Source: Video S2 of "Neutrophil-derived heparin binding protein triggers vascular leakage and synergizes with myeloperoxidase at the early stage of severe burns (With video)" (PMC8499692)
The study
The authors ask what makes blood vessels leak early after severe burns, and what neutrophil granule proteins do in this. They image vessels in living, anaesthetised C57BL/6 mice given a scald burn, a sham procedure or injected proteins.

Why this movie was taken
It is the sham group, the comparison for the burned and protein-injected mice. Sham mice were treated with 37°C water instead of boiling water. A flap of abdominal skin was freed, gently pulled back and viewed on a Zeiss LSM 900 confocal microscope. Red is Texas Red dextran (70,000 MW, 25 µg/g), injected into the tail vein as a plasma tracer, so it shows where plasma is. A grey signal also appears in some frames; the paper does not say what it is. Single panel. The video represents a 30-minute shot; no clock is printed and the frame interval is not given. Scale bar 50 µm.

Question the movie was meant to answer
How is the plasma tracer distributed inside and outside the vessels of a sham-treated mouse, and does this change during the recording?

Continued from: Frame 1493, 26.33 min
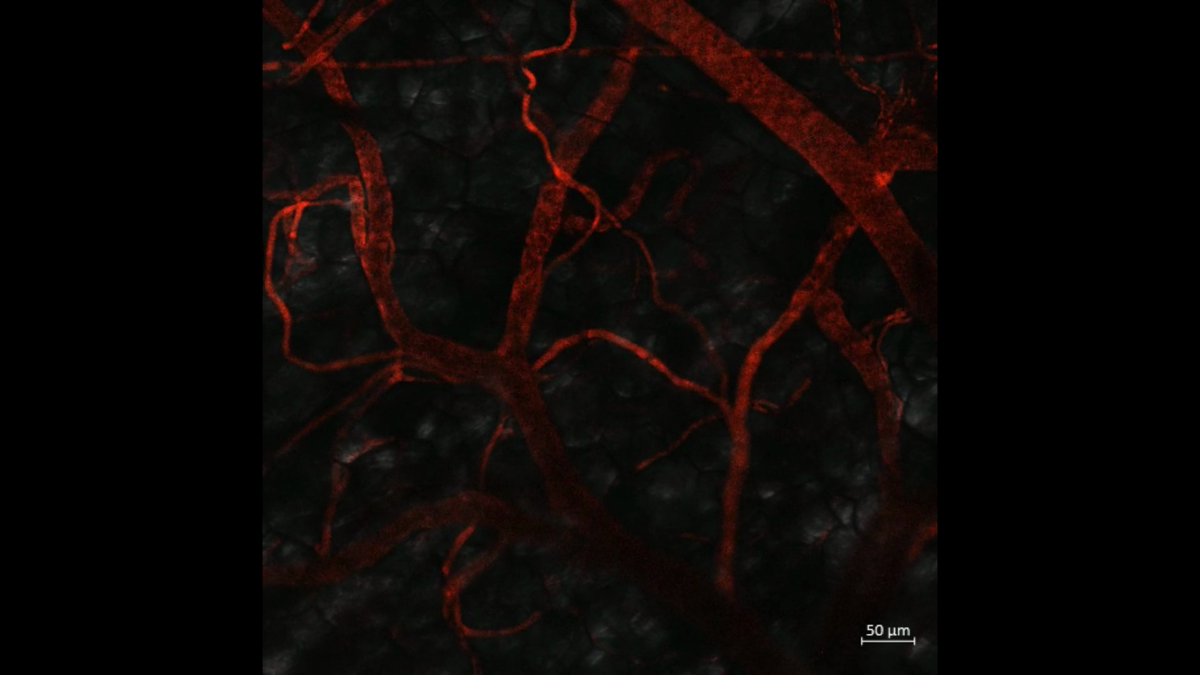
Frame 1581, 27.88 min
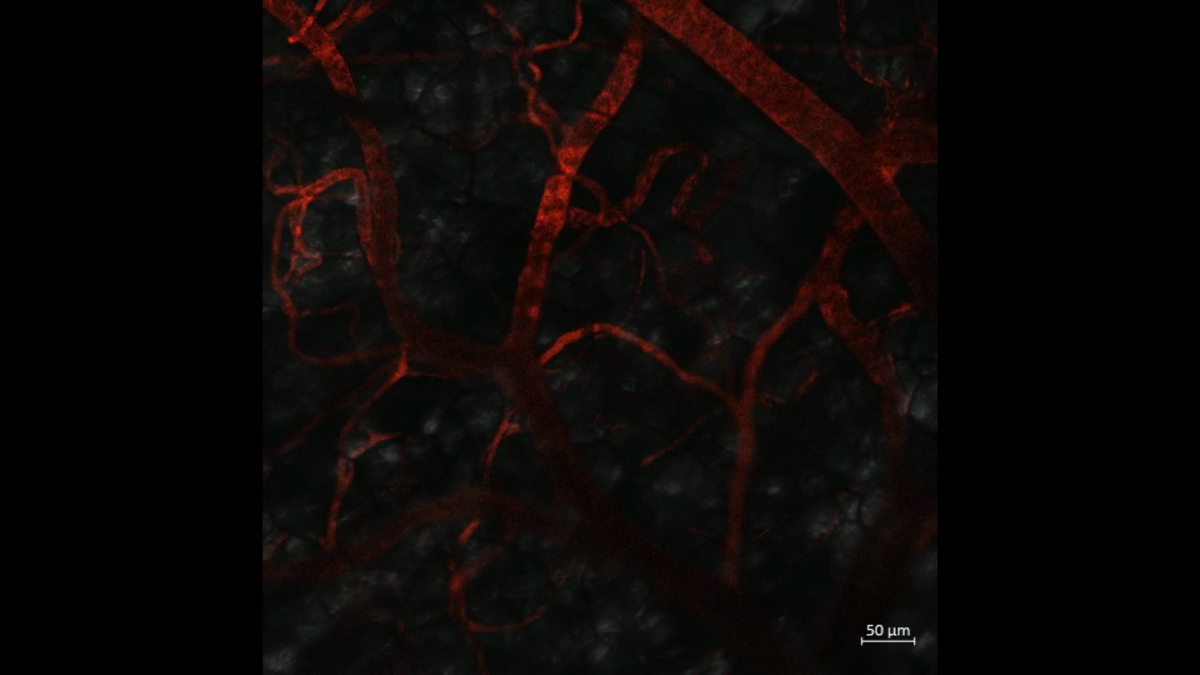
The endothelium is still holding Texas Red dextran in the blood. As the trunk and left arm dim, faint new lines appear among the probable adipocytes, both beside the left arm and between the two arms. They are thin, discrete and join or line up with known vessels, so they are most likely capillaries entering focus rather than a leak mesh. Beside the left arm, one loop and its small branches surround a pocket of fat, which fits the close capillary supply known from other adipose tissue.

Blood is still passing: coarse dark patches rearrange in the brightening right arm as cells displace plasma. The left arm is interrupted at one fixed place, with tracer on both sides; an overlying structure or a dip out of focus is likelier than a clot, though flow across it is untested.

The straight capillary fades gradually, as the plane probably settles deeper. The same sequence ended at 7.84 min and is replayed here, so it is the same test of the barrier, not a second one.

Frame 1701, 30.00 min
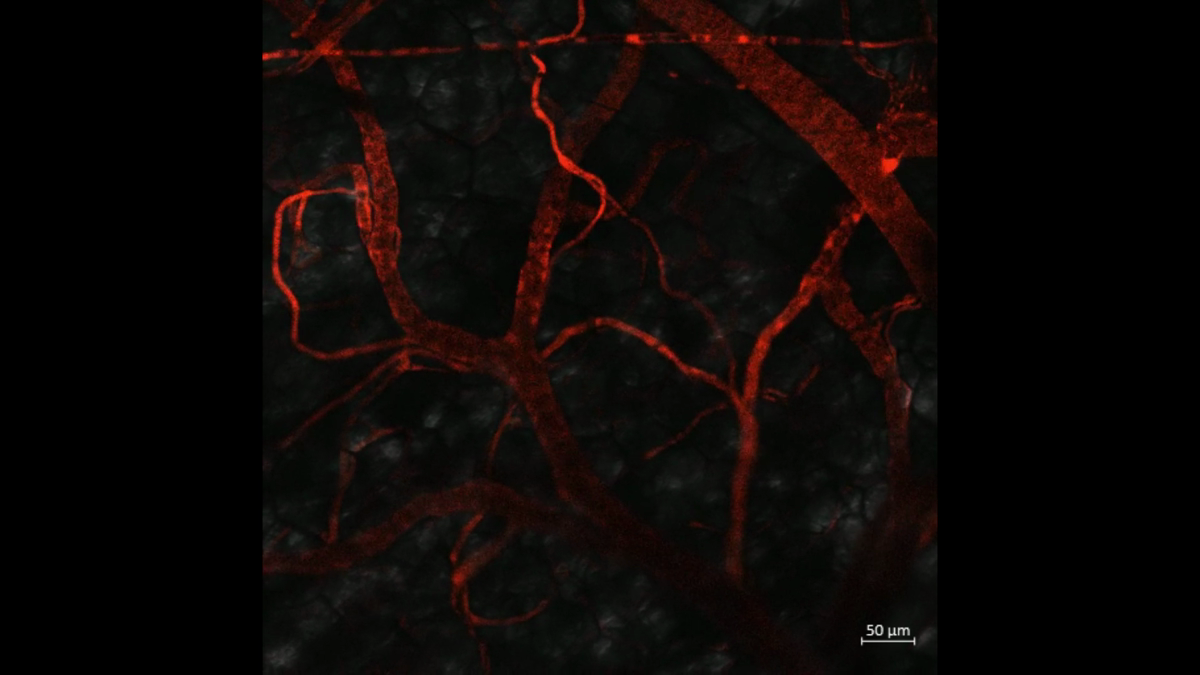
The endothelium ends the movie still holding its plasma in. Until 29.29 min the vessels change little apart from the rearranging mottling of passing blood cells in the right arm; then the trunk, left arm and straight capillary regain clarity by 30.00 min. The slit beside the left arm returns sharp and dark, and seams between the probable adipocytes carry no Texas Red dextran mesh. The upper right arm fades as the capillary crossing it sharpens, so focus has probably shifted, as near 9.74 min, without new perfusion.

That capillary seems to continue upward past the straight one even when the latter is faint, so its apparent junction with the straight capillary may only be a crossing.

As the upper bright vessel comes back into view its dark cells are again seen, and the arching capillary still carries the fixed bright and dark stretches it showed before. Probable stalls there lasted through the recording, yet no tracer pooled around them. This is the end of the one recording, shown again; if each pass represents the full 30 minutes, it is also the latest test of the barrier. Sham treatment produced no visible leak during the filmed period, though slight leakage cannot be excluded.

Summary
The endothelium of this sham-treated skin keeps plasma inside its microvessels, although blood does not move equally through all of them. Texas Red dextran, close to albumin in size, fills capillaries, a bright vessel and a Y-shaped trunk, probably a venule. Blood cells exclude the tracer. In the trunk and its arms their mottling is new in every image, so blood is streaming. In the upper bright vessel and its arching and slender branches, the cells mostly hold their places; in the long straight capillary, gaps keep their order and creep. These segments are probably stalled or nearly so.

From 0.00 to 9.97 min no haze forms and vessel widths stay similar. The bed drifts nearly 20 µm and changes depth, so vessels fade, emerge and recover near 9.74 min; focus explains this better than recruitment. From 10.04 min only the grey signal is shown, revealing probable adipocytes without visible swelling. From 20.05 min both signals show dextran-free seams between these cells.

The three sections are one recording shown as tracer, grey, then both. Each pass may represent ten minutes or the full 30, so movie times are not reliable physiological times.

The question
The plasma tracer stays within the vessels, with no visible extravascular build-up. Signal in the tissue between vessels stays below 0.2% of full scale; in the burned mouse's movie, a similar measure rises about eightfold, although tissue motion may add to that. Leak of that size is therefore clearly absent, but slow or slight leak is only partly excluded, because most background is displayed as pure black. The tracer frames at 0.00 and 6.28 min and the combined frames at 22.24 and 30.00 min show it best: the slit beside the trunk's left arm is dark where sharply focused, as are visible seams between probable adipocytes. The grey frames, such as 13.91 min, cannot test it. The replay is not an independent test, and one sham animal cannot establish the burn effect.

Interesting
1. Cells in the bright vessel and several capillaries scarcely move while the trunk flows. Traction, cooling or drying of the exposed flap may have stalled them, so even sham skin may not be fully perfused. I am confident of the persistence, unsure of the cause, and cannot exclude adherent leukocytes. Fast line scans, red-cell and neutrophil labels, and imaging before and after raising the flap would test it.

2. The arching capillary appears to link the bright vessel to the trunk. Early in the recording one gap creeps along it about 50 µm toward the bright vessel, then stops, so flow there may be weak, reversible or absent. I am moderately sure of the connection and unsure of normal flow direction. A z-stack and line scans would test both.

3. Capillary loops surround pockets of probable adipocytes and appear to drain into the trunk's left arm, while straight, probably muscular capillaries lie at another depth. Fat and muscle may share drainage, so leak from either could load the same venule. I am fairly sure of the loops, but not of shared drainage. Lipid dye, muscle second-harmonic imaging and three-dimensional vessel tracing would test it.

